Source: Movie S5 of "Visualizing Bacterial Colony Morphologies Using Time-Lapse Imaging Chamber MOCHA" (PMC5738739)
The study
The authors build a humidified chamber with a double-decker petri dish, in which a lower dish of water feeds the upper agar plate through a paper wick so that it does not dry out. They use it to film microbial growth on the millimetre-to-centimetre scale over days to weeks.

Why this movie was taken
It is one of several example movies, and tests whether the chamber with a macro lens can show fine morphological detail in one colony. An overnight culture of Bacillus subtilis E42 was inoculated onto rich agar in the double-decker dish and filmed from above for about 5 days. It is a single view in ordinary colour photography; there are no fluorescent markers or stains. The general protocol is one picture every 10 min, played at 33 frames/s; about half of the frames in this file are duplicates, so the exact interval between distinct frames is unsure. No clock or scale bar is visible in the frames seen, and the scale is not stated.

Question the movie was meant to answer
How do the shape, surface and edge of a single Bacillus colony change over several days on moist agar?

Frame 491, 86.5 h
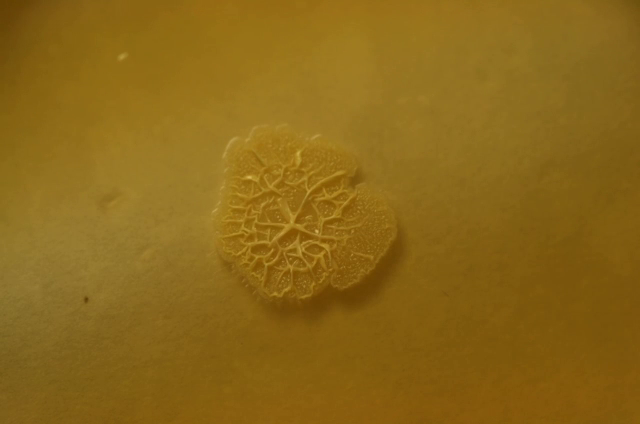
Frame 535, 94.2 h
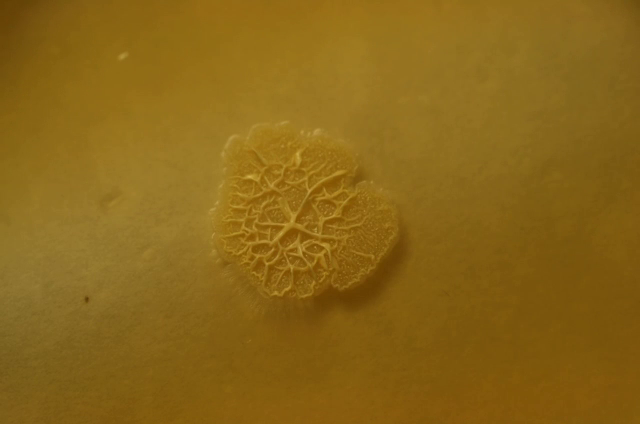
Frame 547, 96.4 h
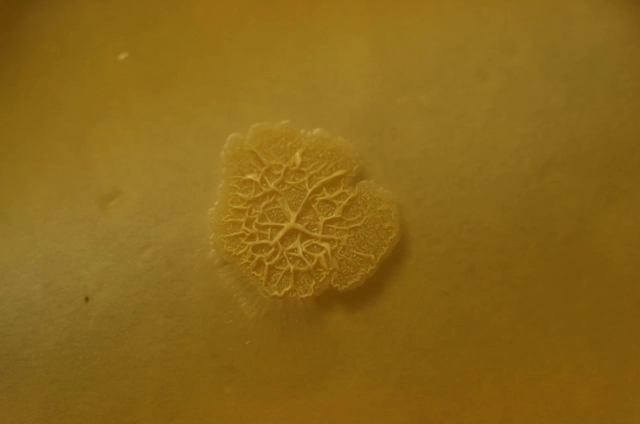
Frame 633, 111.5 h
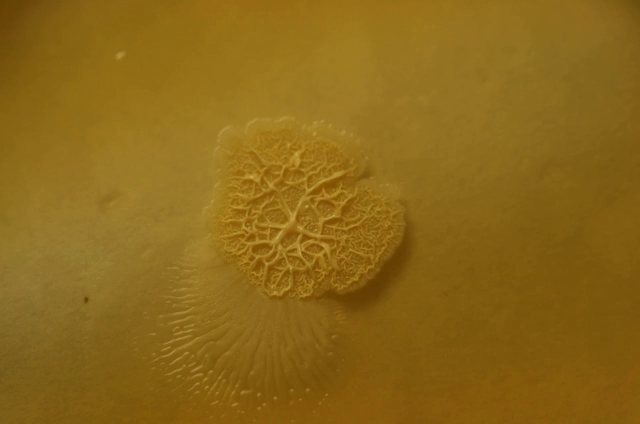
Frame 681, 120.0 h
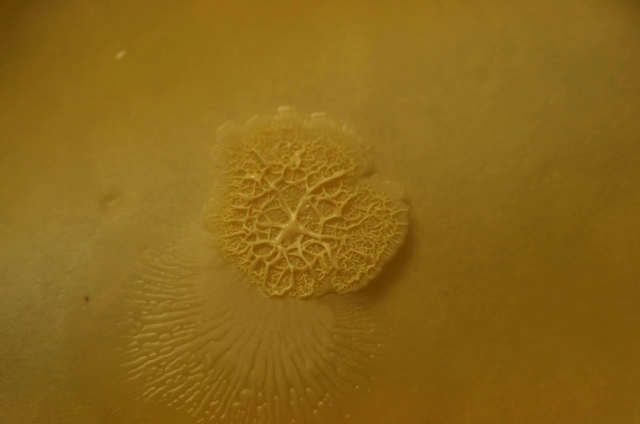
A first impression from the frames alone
Beads appear ahead of the visible front, stay put, brighten and are overtaken. Seen: bright beads arise with clear gaps between them and the strands, hardly move, brighten over hours, then lengthen or merge with strands; new ones repeat this farther out. Inference: scattered cells travel unseen and found microcolonies, so the fan becomes visible partly by growth in place and not only by moving tips. A front advancing by seeding and filling in differs from a continuous swarm or sliding front. Droplets gathering on the film could look alike.

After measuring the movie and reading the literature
Beads appear ahead of a spreading Bacillus fan
In one film of an old wrinkled Bacillus colony, a faint halo spreads over the agar first, and hours after it has passed, small nearly fixed beads appear in it with clear gaps between them and the visible strands, brighten over hours, and in the inner part are later joined by the strands; whether the beads contain growing cells was not tested.

What is untested comes first: no cell is resolved, so that the beads contain cells, grow, or come from single founders is inference from one fan in one movie.

What is seen is solid. About four days in, this wrinkled Bacillus colony breaks out on one side. Beads appear ahead of the visible strands, at 15-27 grey levels over noise of about 1, with view drift within half a pixel and no tracks in a control sector. Eighty-five automatic tracks, an upper count, began with an empty gap of at least 10 px. In ten hand-picked beads the gap showed no consistent bridge: slightly above flanking ground in five, below in five. Positions hold to a median 1.0 px over about four hours (n=68), though the earliest beads slid 3-6 px outward. Nine of twelve chosen sites brightened over hours. By eye, strands later reached three early beads, A, B and C; outer ones were still distinct at the end.

A faint halo leaves first, from 102 px radius at frame 461 to 189 px at 565. In seven of seven beads where the halo could be measured it had passed 32-80 frames before the bead was visible. My inference is a thin liquid film that sets down sparse cells, which become visible after growing.

Several results go against this. Three of twelve sites, all close in, faded or flickered before strands arrived; bead F vanished in about 1.5 h and F2 dipped and recovered, which fits flooding or droplets better. The lag behind the halo is variable. Bead A shows a faint link to the fan within about two hours, and a monolayer joining every bead would be invisible. Among tracks born at 520-570, 10 of 13 were lost, merging not separated from fading. Appearance is not strictly outward. I therefore give local growth of cells ahead of the strands 55%, hidden continuous layer 25%, droplets 17%.

The source paper notes only a 'sudden outgrowth', with eDNA or mutants suggested; Fig. 2e is too small to show beads. The nearest opened work is the B. subtilis swarm study, where a thin monolayer thickens later and isolated edge cells are pinned; scattered microcolonies are known from Capnocytophaga and water flooding from B. subtilis. What is left is the combination in an old biofilm colony. S2 gives only suggestive specks. Cell-resolution imaging or plating agar from the gaps just after the halo passes would decide.

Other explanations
1. Thickened nodes or tips of a continuous layer or strands below resolution (about 25%). For: line to A within about 2 h, radial sliding, strands later run into A, B and C; a swarm monolayer would be invisible. Against: no consistent bridge at birth in ten beads, but a monolayer would pass that test.
2. Liquid droplets or swellings from dewetting or water uptake (about 17%). For: F lost in about 1.5 h, F2 dip, G flicker, 3 of 12 sites and all inner; halo first. Against: 9 of 12 brighten for hours without drifting away. A mix (liquid around microcolonies) is possible.
3. Contaminants or older inoculum microcolonies (about 3%). Against: beads confined to the fan, behind the halo where measured.
4. Drift, compression or dust (<1%): checks. One tracker hit far out (radius 214 px) was cut from the counts as outside the bead zone.

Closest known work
Nearest: PMC5296600 (opened at passages). B. subtilis swarms in thin films as a monolayer, thickens later from the base outward, and isolated edge cells are pinned by capillary forces until incorporated. Same: thin layer first, thick growth later, pinning. Left as new: isolated macroscopic beads ahead of the thick strands, from an old wrinkled colony on 1.5% agar.
PMC11773418 (opened): Capnocytophaga swarms end as scattered microcolonies disconnected from the parent. Same: detached microcolonies. Differs: gliding anaerobe, visible swarm first; no later strand front in passages read.
PMC4616241 (opened at passages): surfactin lets water flood agar in a thin layer where B. subtilis swarms; a local breach makes a tendril; 'motile bacterial packs'. Differs: packs are motile, young colonies.
PMC4613199 (opened at passages): flow in the fluid layer around a B. subtilis colony; no microcolonies there.
PMC1501027 (opened at passages): tendril-like clusters, then film fills between them; not detached beads.
PMC5515258 (opened at passages): motile cells leave mature biofilm near a competitor.
Abstracts only: PMC4403855, PMC7963483 and PMC9200279.

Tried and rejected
Automatic strand-front radius failed (stuck at 70-93 px while strands plainly went farther), so no strand speed is given. Dark-speck centroid as drift reference was too noisy. Halo radius after about frame 589 hits the measuring limit and is not used. Exponential growth was not fitted because relief contrast is not biomass. Other movies were judged by eye only. Corrected from the first version: number of movies looked at, number of searches, the lag range, and the claim that bead A's gap stayed empty.

